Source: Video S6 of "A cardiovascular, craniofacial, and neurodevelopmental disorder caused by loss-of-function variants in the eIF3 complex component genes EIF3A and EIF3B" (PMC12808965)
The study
The authors report people carrying variants in EIF3A or EIF3B, which encode core subunits of a translation initiation complex, and use CRISPR-Cas9 to make zebrafish mutants in the orthologous genes eif3s10 and eif3ba, then examine their development.

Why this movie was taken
It is one of several example recordings used to assess the heart in mutants and siblings. It shows a single live embryo, most likely homozygous eif3s10−/−, at 3 days post-fertilization, treated with PTU to block pigment. Heart fluorescence (probably the myl7:EGFP transgene; not stated for this movie) is shown in false colour, purple low to yellow high. The PyHeart4Fish software overlays a cyan box labelled ventricle and a red box labelled atrium, each with a printed area in µm²; the dashed inner boxes are not explained. Recorded at 25 frames per second for about 20 s (clock 0.04 to 19.96 s). Scale bar 50 µm.

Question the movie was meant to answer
What are the shape and arrangement of the two heart chambers in this mutant, and how does each move over time?

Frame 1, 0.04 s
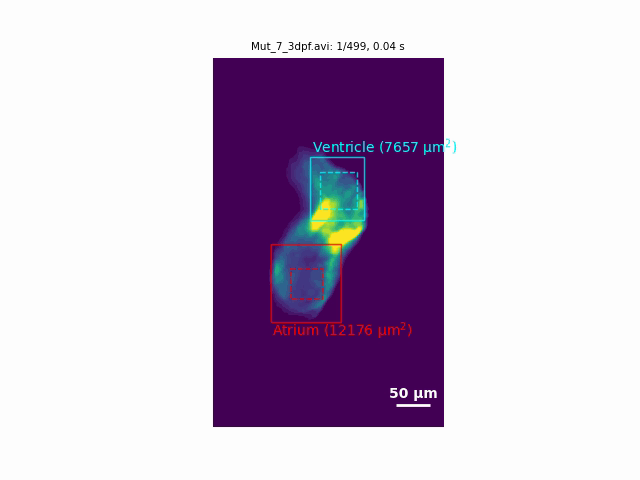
The embryo's heart is a two-chambered muscular pump. Blood normally enters the thin-walled atrium, crosses the atrioventricular canal into the thicker ventricle, and leaves through the outflow tract. Calcium released with each action potential drives sarcomere shortening, and a delay at the canal makes the atrium contract before the ventricle. By 3 dpf in wild-type zebrafish, looping has usually brought the chambers nearly side by side. Loss of eif3s10, encoding a core eIF3 subunit, could limit the protein synthesis needed for growth, looping or contractile assembly; the recording tests chamber form and motion, not translation itself.

Here the chambers form an elongated tube, roughly twice as long as wide, with a shallow bend, which suggests incomplete looping. Stacking alone is weak evidence: the software lets the user rotate the heart (PMC10126419), and the study's wild-type hearts are also displayed with the ventricle above the atrium. Those hearts are stubbier, about 1.5-1.6 times as long as wide, with a rounded ventricle on a short, broad junction, although embryo tilt could still exaggerate the difference. The atrium is a distended oval sac, dim centrally and brighter along its walls, as expected of thin myocardium around a lumen. The ventricle looks smaller, and signal peaks in two bands flanking the junction, probably where myocardium is thick, folded or seen edge-on; if the reporter is myl7:EGFP, brightness marks cardiomyocytes, not calcium or force. The faint lobe beyond the ventricle may be outflow tract or out-of-focus wall. The printed areas approximately match the boxes, so they are not chamber sizes. One frame cannot reveal the beat phase.

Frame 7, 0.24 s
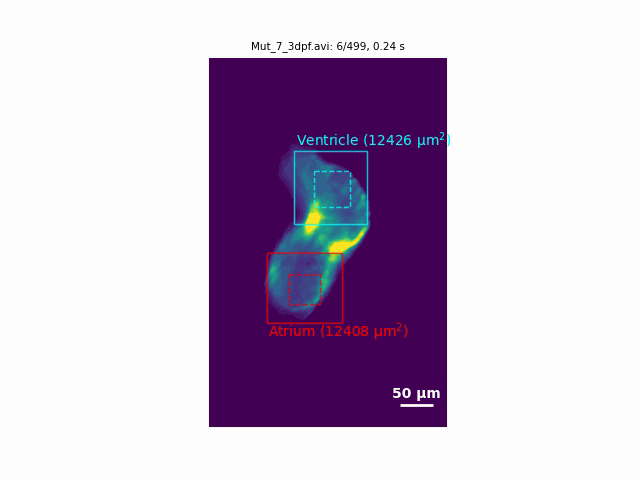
The ventricle is relaxing and refilling, so the opening frame caught it near the end of contraction; the smaller ventricle noted there was partly a beat phase, not necessarily a small chamber. As its cardiomyocytes presumably clear calcium and their cross-bridges detach, the outer wall bulges outward and the atrioventricular junction moves toward the atrium. The ventricular centre dims and the two junctional bands narrow and separate, as expected when shortened, folded myocardium stretches around a widening lumen. Expansion starts slowly and is still speeding up at 0.24 s: the ventricle box grows by about 60%, a rough index of chamber size.

The atrium stays distended, with only small, inconsistent changes in its box. Early filling is therefore probably driven by ventricular recoil and existing pressure rather than a strong atrial contraction, perhaps with venous inflow replacing blood that leaves the atrium. Blood and valve motion are not visible, so flow direction, including possible backflow from the outflow tract, remains untested.

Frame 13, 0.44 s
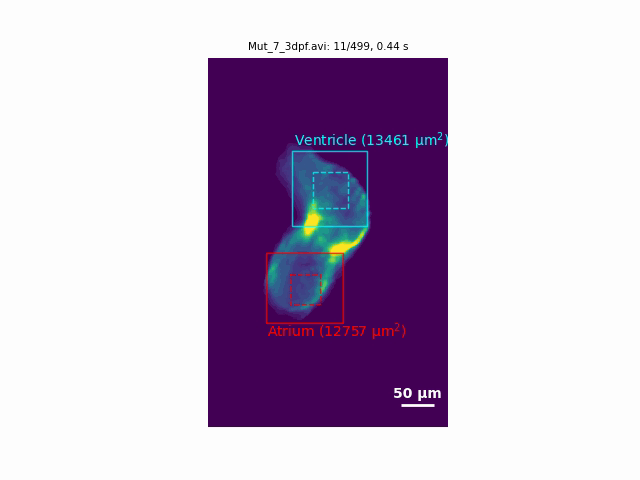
The ventricle finishes its rapid relaxation and enters a near-quiet pause in diastole, with both chambers relaxed. Its box grows only about 8%, levelling off by 0.40-0.44 s, so the acceleration noted at 0.24 s ended there. Elastic recoil is probably spent, and the stretched wall and low filling pressure now balance. The bands flanking the junction barely move, which fits resting myocardium.

The atrium does not contract. Its box rises about 3%, little more than frame-to-frame scatter, so atrial emptying does not account for this late ventricular filling. Slow venous inflow could be passing through the atrium into the ventricle, though flow and valve state are unseen.

The heart is presumably waiting for the next pacemaker impulse from the venous pole. About 0.4 s has passed since near end-systole without another beat; wild-type cycles at this age often last roughly 0.3-0.5 s, so a slow rhythm is possible, but temperature or anaesthetic could also slow it, and a full cycle is needed.

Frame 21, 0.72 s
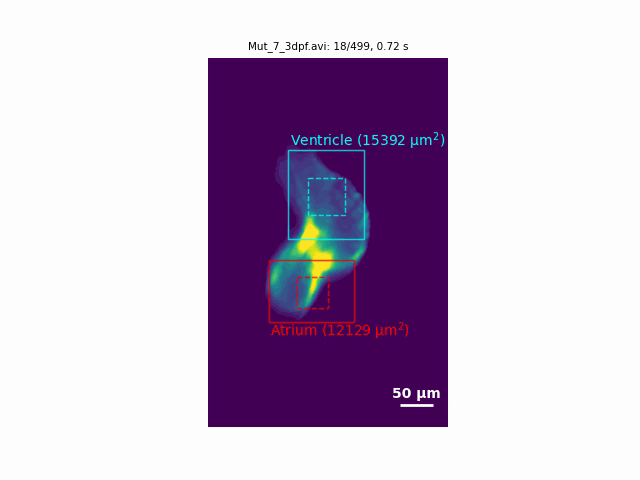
The atrium now contracts, ending the pause, and the excitation appears to move on into the atrioventricular canal. From about 0.52-0.56 s, the atrial wall on the ventricle's outer-curve side draws inward, first near the venous end, and its edge becomes a bright, thickened band as cardiomyocytes shorten and bunch. That wall moves in by about 15 µm while the opposite wall stays put, so the mid-atrium narrows from about 86 to 71 µm by 0.64 s. The ventricle lengthens toward the atrium, its box peaking at 0.60-0.64 s about 35% above the 0.44 s value. This fits atrial contraction topping up the ventricle, but the figure is inflated: the junction shifts, and the largest jump, at 0.60 s, comes as the box widens to take in the faint outflow-side lobe.

By 0.68-0.72 s the two canal bands converge, probably as canal myocardium contracts and narrows the opening, which would limit backflow. The ventricular outer wall remains bulged, so the box's late fall does not establish ventricular contraction. The atrial box barely changes and now includes space outside the atrium, so it misses this emptying.

Near end-systole at 0.04 s with no new systole completed implies a cycle above about 0.68 s, strengthening the slow-rhythm reading; the cause remains open.

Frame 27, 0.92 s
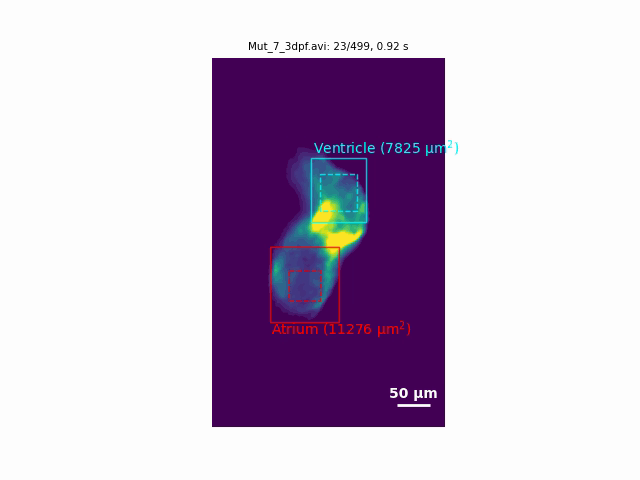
The ventricle now contracts while the atrium relaxes and refills, so excitation crossed the canal and atrioventricular order is preserved for this beat. From about 0.76 s the ventricular base is pulled toward the outflow end. Its outer-curve wall near the canal shortens into a thick, bright band, and the central wall brightens as myocardium bunches. The ventricular box falls by about half, fastest at 0.80-0.88 s and then slowing near end-systole. This exaggerates emptying, because the box also drops the outflow side, and ejection itself is unseen.

The atrial band fades by about 0.80 s as that wall bulges outward. The atrium then lengthens as the canal moves away from it, and its box climbs from 0.80 s. Ventricular shortening probably helps draw venous blood in, although backflow through the canal could also contribute.

Returning near end-systole about 0.9 s after the opening suggests roughly 65 beats per minute, slow for 3 dpf, though more beats are needed.

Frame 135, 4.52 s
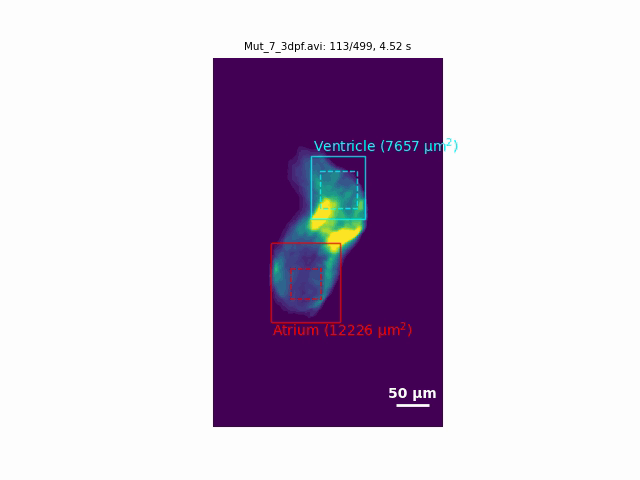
The mutant heart keeps a slow, apparently regular rhythm, and its pump cycle repeats almost unchanged. End-systole recurs at 3.64 and 4.52 s, a period of about 0.88 s (68 beats per minute), and four beats of about 0.9 s would fit the 3.6 s since the last note. The ventricle relaxes, pauses near 3.96-4.08 s, and gets a late boost as the atrium contracts around 4.16 s. The canal bands then converge and the ventricle shortens, so atrioventricular order holds again. No extra atrial contraction appears in the pause, so the slowness probably reflects infrequent pacemaker firing rather than dropped impulses at the canal.

The ventricular box returns within about 2% of its earlier end-systolic value, suggesting consistent shortening with no progressive fatigue or dilation. The atrium again draws in mainly along the ventricle's outer-curve side, a repeatable pattern that could reflect anatomy or viewing angle. The chambers stay nearly end to end in every phase, so beating does not create that arrangement, though embryo tilt still could.

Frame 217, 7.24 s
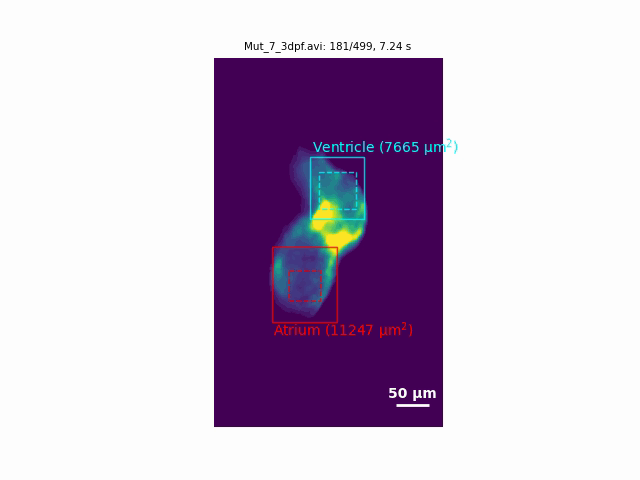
The mutant heart keeps its slow rhythm and stroke over three more beats, with no sign of fatigue, dilation or rearrangement. Near end-systole the ventricular box returns to within 1% at 4.52, 6.36 and 7.24 s. The three cycles, timed from canal convergence, last about 0.90, 0.97 and 0.89 s (62-68 per minute). The longest contains a drawn-out relaxed pause (about 5.72-5.92 s) with no contraction of either chamber, so the next pacemaker impulse probably came slightly late. The smaller atrial box at 7.24 s probably reflects slightly earlier refilling, not a lasting change.

The latest beat clarifies how the canal works. The atrium is drawn in by 6.92 s, the canal bands meet by 7.04 s and thicken into a bridge at 7.12 s as the atrium relaxes, and the ventricle shortens fastest at about 7.08-7.16 s. By 7.24 s the bridge has thinned but still joins the bands, with the ventricle almost at its smallest. The canal myocardium therefore probably acts as a transient sphincter that stays narrowed through most of ejection and limits backflow. In wild-type zebrafish, reversing flow is common at the canal before valves form (PMC2773122), so this narrowing need not be a complete seal. Whether it seals, or valve tissue helps, cannot be judged without seeing blood or endocardium.

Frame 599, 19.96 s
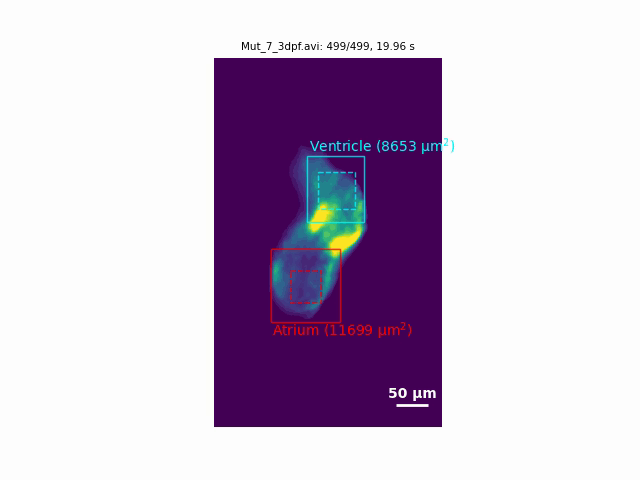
The mutant heart completes about 14 more beats with the same order and reach, so its contractile machinery keeps working for about 20 s without visible fatigue or dilation. Cycles since the last note average 0.90 s (67 per minute) and range from about 0.85 to 0.98 s, with no dropped beat. In the last beat the ventricle relaxes quickly until about 19.32 s, then slows. The atrium starts to draw inward at 19.48 s, the canal bands meet by 19.64 s, and the ventricle shortens fastest around 19.68-19.72 s. Its box bottoms near 7,200 µm² at 19.88 s, slightly below the earlier end-systolic values, and has risen about 20% by 19.96 s as the bands part and refilling begins.

Slow pacing with intact atrioventricular conduction therefore persists to the end; maternal eIF3 could be supporting contractile assembly. Two wild-type hearts from the same study beat at about 131 and 144 per minute with almost no cycle-to-cycle variation, so this heart runs at about half their rate and slightly less evenly. The persistent elongated, shallowly bent layout still fits incomplete looping, but linking either feature to eif3s10 loss requires siblings imaged at the same angle, temperature and anaesthesia, conditions not given for these recordings.

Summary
The mutant heart works as a slow, sequential two-chamber pump. From near end-systole at 0.04 s, the ventricle relaxes quickly, probably by elastic recoil, and reaches a quiet diastole by 0.40-0.44 s. The atrium contracts from about 0.52-0.56 s, and the ventricle box peaks at 0.60-0.64 s. Myocardium flanking the atrioventricular canal converges by 0.68-0.72 s. The ventricle then shortens, fastest at 0.80-0.88 s, as the atrium re-expands, and is near end-systole again at 0.92 s.

The same order returns at 4.52 s, 7.24 s and in the last beat, where the ventricle begins to re-expand by 19.96 s. Over the whole recording 22 atrial beats recur every 0.90 s on average (67 per minute, range about 0.85-0.98 s). The canal travels about 35 µm each time, with no skipped beat and no progressive loss of motion. Pacemaking, conduction and contraction are therefore sustained for 20 s. Blood flow, calcium and translation were not visible, so pumping efficiency and the molecular cause remain unknown.

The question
Partly answered. The atrium is an oval sac joined to a ventricle that bulges on its outer curve, forming a shallowly bent tube about twice as long as wide. This layout persists in diastole (0.44 s) and near systole (0.92, 4.52 s). Two wild-type hearts from the same study are also displayed with ventricle above atrium, but are stubbier (about 1.5-1.6 times as long as wide), with a rounded ventricle on a short, broad junction. The elongation suggests incomplete looping, though a tilted embryo could contribute.

Motion is clearer. The ventricle expands, pauses and shortens toward its outflow end, its box varying from about 7,200 to 18,400 µm². The atrium narrows from about 86 to 72 µm before each ventricular contraction, almost entirely by one wall moving in. Wild-type atria also draw in mainly from one side, so this is probably not a defect in itself. The boxes cut across the chambers and miss atrial emptying, so true areas and ejection remain unmeasured. The beat is about half as fast as in those wild types (131 and 144 per minute), but with unknown temperature and anaesthesia and few animals, the difference cannot be assigned to genotype from these movies.

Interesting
1. The slow rhythm includes a pause with both chambers relaxed and no extra atrial beat, and the pause was longer in a slow cycle (5.72-5.92 s). Cycle length varies by about 0.03 s (standard deviation), against 0.003-0.007 s in the two wild types. Infrequent, slightly uneven pacemaker firing is more likely than conduction block (moderately sure); temperature or anaesthetic could explain it. Optical mapping of voltage or calcium, with siblings at matched temperature and anaesthetic, would test this.

2. The canal shuttles along the heart in every beat, toward the atrium before systole and toward the outflow during it. Ventricular contraction may thereby stretch the atrium and help draw in venous blood (moderately sure of the motion, unsure of its effect). Tracking red cells alongside the walls would separate suction from backflow.

3. Canal myocardium closes into a bright bridge by about 7.04-7.12 s, which thins but holds until about 7.32 s, just after the ventricle is smallest, and opens at 7.36-7.44 s as the ventricle re-expands. A muscular sphincter may therefore limit backflow through most of ejection (low confidence, because overlapping walls could mimic closure, and reversing canal flow is common in wild-type embryos before valves form, PMC2773122). Fast light-sheet imaging of myocardium, endocardium and blood would show whether it seals and whether valve tissue contributes.

